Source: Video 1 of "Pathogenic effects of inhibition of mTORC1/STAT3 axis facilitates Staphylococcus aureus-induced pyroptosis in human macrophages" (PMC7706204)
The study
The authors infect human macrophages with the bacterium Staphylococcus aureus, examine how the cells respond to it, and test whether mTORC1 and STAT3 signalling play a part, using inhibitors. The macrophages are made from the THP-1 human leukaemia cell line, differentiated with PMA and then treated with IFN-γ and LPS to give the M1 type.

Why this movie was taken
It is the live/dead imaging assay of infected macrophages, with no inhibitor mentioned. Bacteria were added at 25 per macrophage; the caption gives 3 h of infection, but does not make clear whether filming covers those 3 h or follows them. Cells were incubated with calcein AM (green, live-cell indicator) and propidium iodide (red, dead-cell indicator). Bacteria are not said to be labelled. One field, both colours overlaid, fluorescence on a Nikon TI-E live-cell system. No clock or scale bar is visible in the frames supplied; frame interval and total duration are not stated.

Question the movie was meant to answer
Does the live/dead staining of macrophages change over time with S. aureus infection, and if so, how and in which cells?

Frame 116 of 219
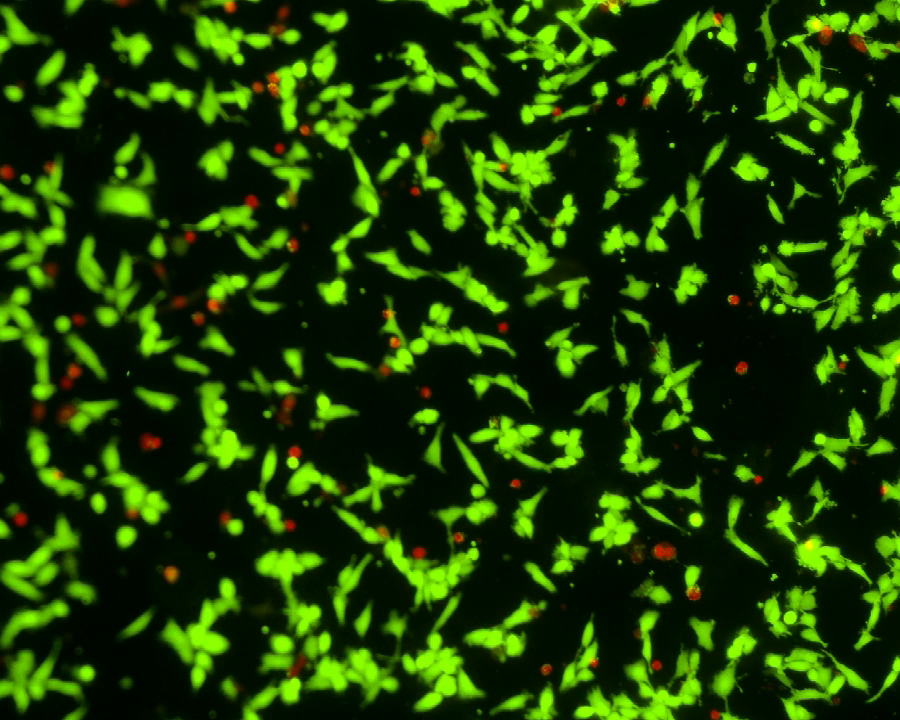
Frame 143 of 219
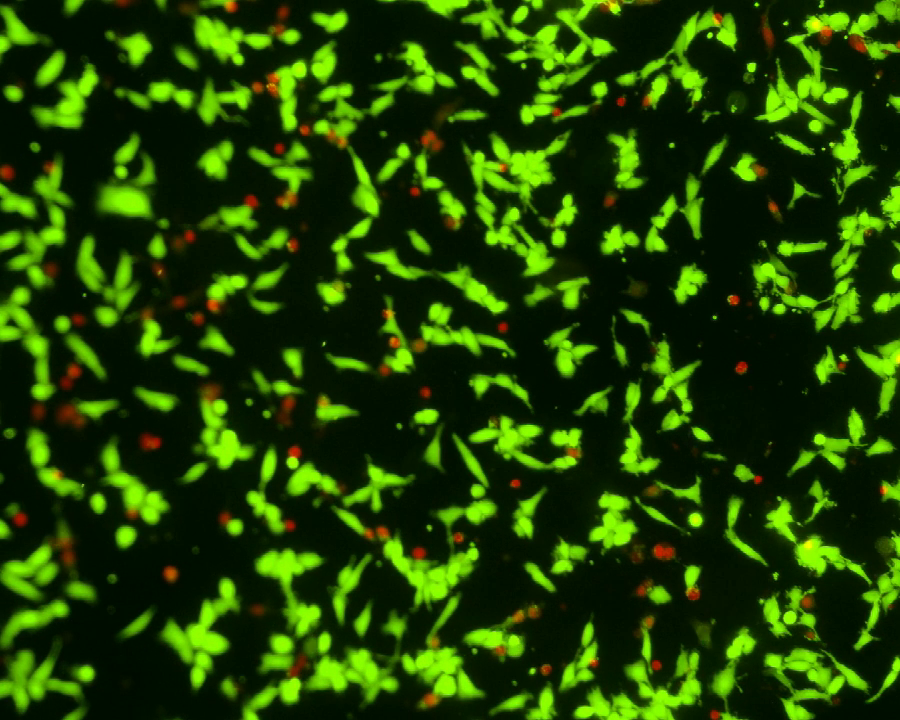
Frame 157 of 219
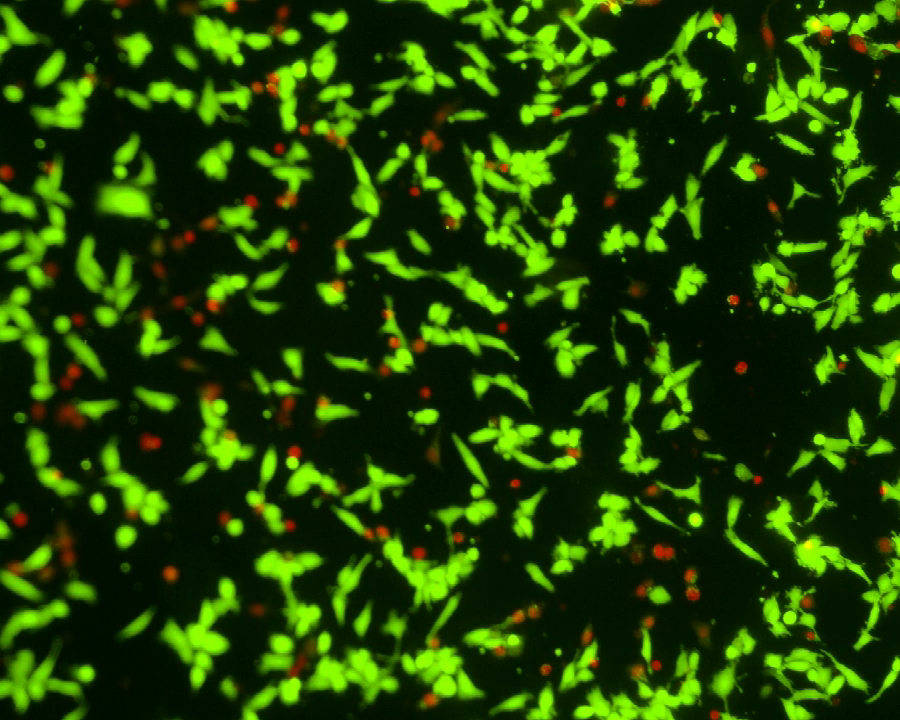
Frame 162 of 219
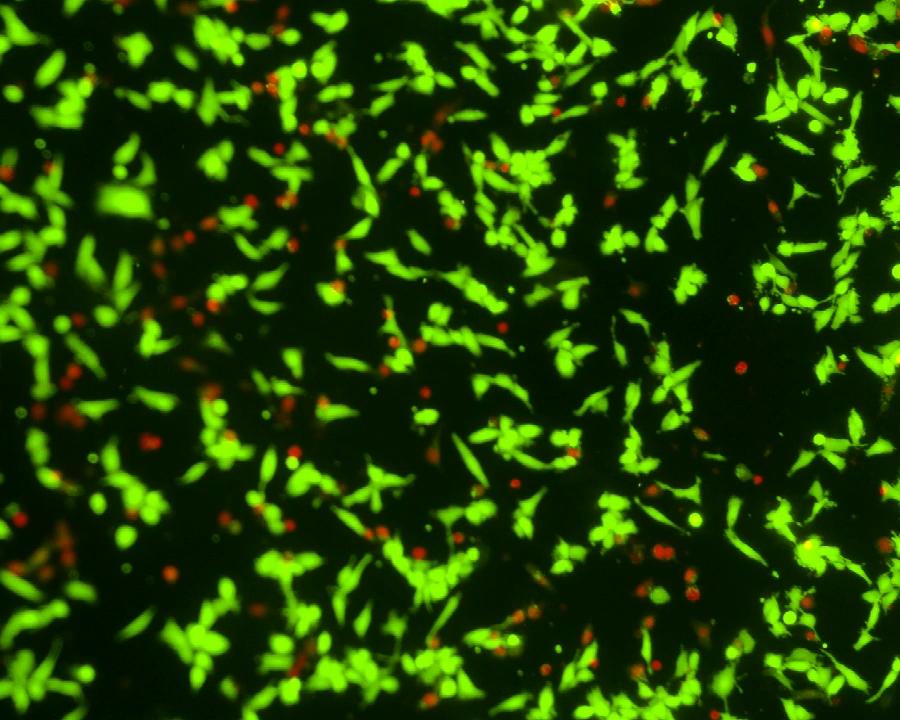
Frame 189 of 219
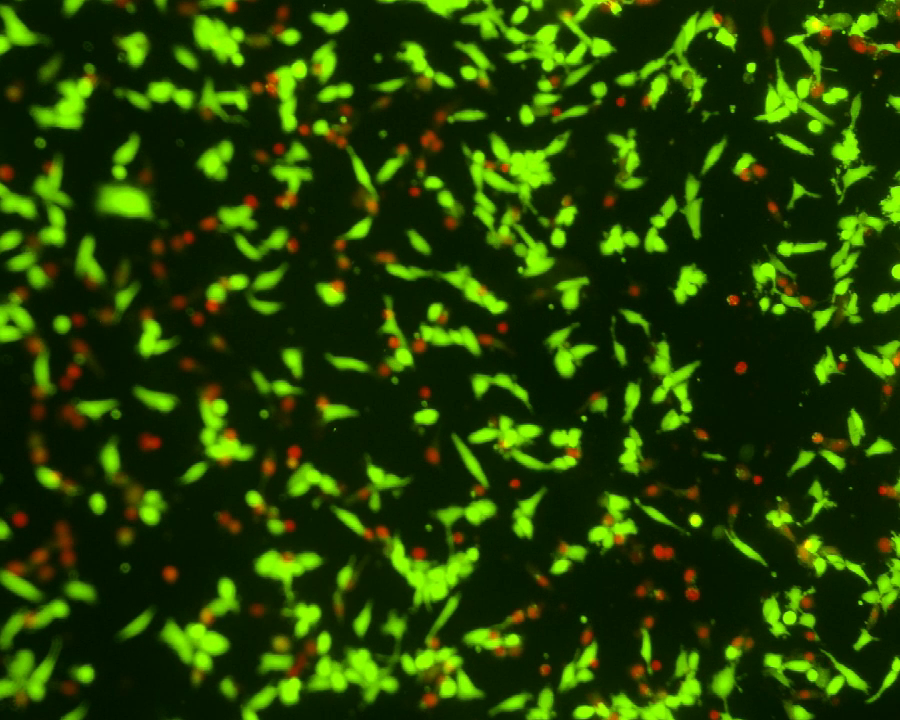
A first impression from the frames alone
Risk of membrane failure per surviving macrophage keeps rising. The notes count about three losses per image around frames 143-157, eight or nine between 162 and 189, and about thirteen to fifteen by the end, while the pool of calcein-positive cells shrinks. The hazard per survivor therefore climbs faster than the raw count. A constant-rate process cannot give this; growth of bacteria or toxin, a multi-hit lesion, release of lytic factors from dead cells, or cumulative light/dye damage could. If images were regular and spanned the 3 h of infection (not established), the rate would double roughly every 20 min, close to the doubling time of S. aureus in rich medium. That match is only suggestive.

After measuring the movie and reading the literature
Infected macrophages die faster as filming proceeds
In one film of Staphylococcus-infected macrophages, the chance per image that an intact cell loses its membrane rises about ten-fold or more and then may level off, but with no clock and no uninfected control the film cannot say why.

What cannot be tested comes first. The movie has no clock, one field and no uninfected film with the same dyes and light. It can show how risk changes per image, but not why.

The file holds 44 images. In images 2-42 I counted 279 lasting new red nuclei; 232 also lost green calcein at the same place, against 106 expected by shuffled timing. Inspecting samples changed the early picture: about 9 of 12 early onsets are dead cells drifting in, whereas most mid-film and late ones are green cells dying where they sit. The paired count is therefore the better one. The late hazard, with 600 cells at the start, is about 4% per image, against 0.25% in images 12-21 and 0.05% (three events) before that. The unpaired count gives 0.41% to 4.73%. Starting numbers of 530 or 700 do not change this. A constant risk is rejected. The observation is confirmed, although the first reader's counts were too low.

'Keeps rising' is not secured at the end. From image 35 no count shows a significant further rise. The last image is excluded for a jump in focus or time.

Dead nuclei keep stable brightness and the whole field contributes. One measurement speaks against a clean reading: at image 32 to 33, just before the surge, whole-image and survivor differences jump, so a refocus or longer gap there is possible. Shape change among cells away from deaths does not lengthen through the surge, and the rise starts earlier, so I doubt this is the main cause.

Infection-driven lagged killing is my best guess, at about one half. The paper shows inflammasome markers in infected cells, but not in these filmed cells. Light and dye damage would look the same. A bacterial doubling clock is neither shown nor excluded: the paired doubling is 5.4 images, near 23 min only if the images covered 3 h, and a power law fits almost as well. Alpha-hemolysin was undetectable. Neighbour pairing is weak and inconsistent.

The source paper says only that infection induced death; Figs 1-3 hold no live/dead data. S. aureus killing of THP-1 cells is known, and load-dependent macrophage death was measured for M. tuberculosis. What remains is one uncontrolled hazard curve, an ordinary feature of delayed killing.

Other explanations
1. Cumulative light or dye damage, alone or with infection (about 0.27). For: repeated two-colour exposure, calcein rising into saturation, onset across the whole field. No test available.

2. Exponential bacterial or toxin growth setting the rate (about 0.1). Not excluded. Full-count doubling is 7.4 images (6.4-8.8) overall, 11.2 for images 2-33 and 5.5 for 24-42, with N0 = 450; but early counts include arriving corpses, so that shortening is partly artefact. Paired doubling is 5.4 images: about 23 min if 44 images covered 3 h, which is not established. This is near the first reader's 20 min, and I do not claim to refute it. Against: a power law fits the paired data almost as well (delta AIC -326 against -328), late flattening, penicillin/streptomycin in the culture medium (presence during infection not stated), alpha-hemolysin not detected (other leukocidins not measured).

3. Death spreading between neighbours (about 0.06). Pairs 25-45 px apart dying in the same image: 20 against 11.3 expected, p 0.009, one of 15 uncorrected tests. Within 1 image 38 against 32.5; within 3 images 69 against 72.4. Double-counted nuclei can produce it.

4. Changing interval, focus or counting as main cause (about 0.07). Against: shape change away from dying cells does not rise through the surge (3.65, 3.64, 2.82, 2.02, 2.14%; 2.3-3.8% in the preceding images). For: at image 32 to 33 whole-image difference jumps 1.40 to 2.64, and survivor difference 2.16 to 4.26, just before deaths double. A longer gap or refocus there cannot be excluded, but the rise is also present before it (paired 0.25% to 0.64%).

5. A single step: worse than exponential (paired N0 600: -259 against -328).

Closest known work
Nearest on cells and bacterium: PMC4466499 (passages opened): live S. aureus kills THP-1 cells from outside (120 min) and after uptake, through LukAB. Same bacterium and cell line; differs in fixed endpoints, monocytes, and no hazard in passages read.

PMC11434515 (passages opened): S. aureus leukocidins make human neutrophils PI-permeable, at 30-180 min; different cell, sparse times.

Nearest on the risk idea: PMC5319838 (passages opened): macrophage death probability rises with internalised M. tuberculosis number; different bacterium, slower, load measured.

PMC6294780 (passages opened): live single-cell pyroptosis timing and PI-positive counts over time with toxin triggers; no S. aureus in passages read.

PMC7706204 (source, opened): same movie, qualitative.

Left as new: only a per-image hazard curve for this one uncontrolled field.

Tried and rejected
Constant hazard and single step. Red-threshold drift. Focus gradient across the field (thirds equal). N0 = 430 (contradicted by 251 survivors). Early onsets as deaths: about 9 of 12 are arriving corpses. My earlier claim that changing doubling rules out a 20 min clock: withdrawn. Spreading front: weak, inconsistent. Texture in drug films does not count deaths.

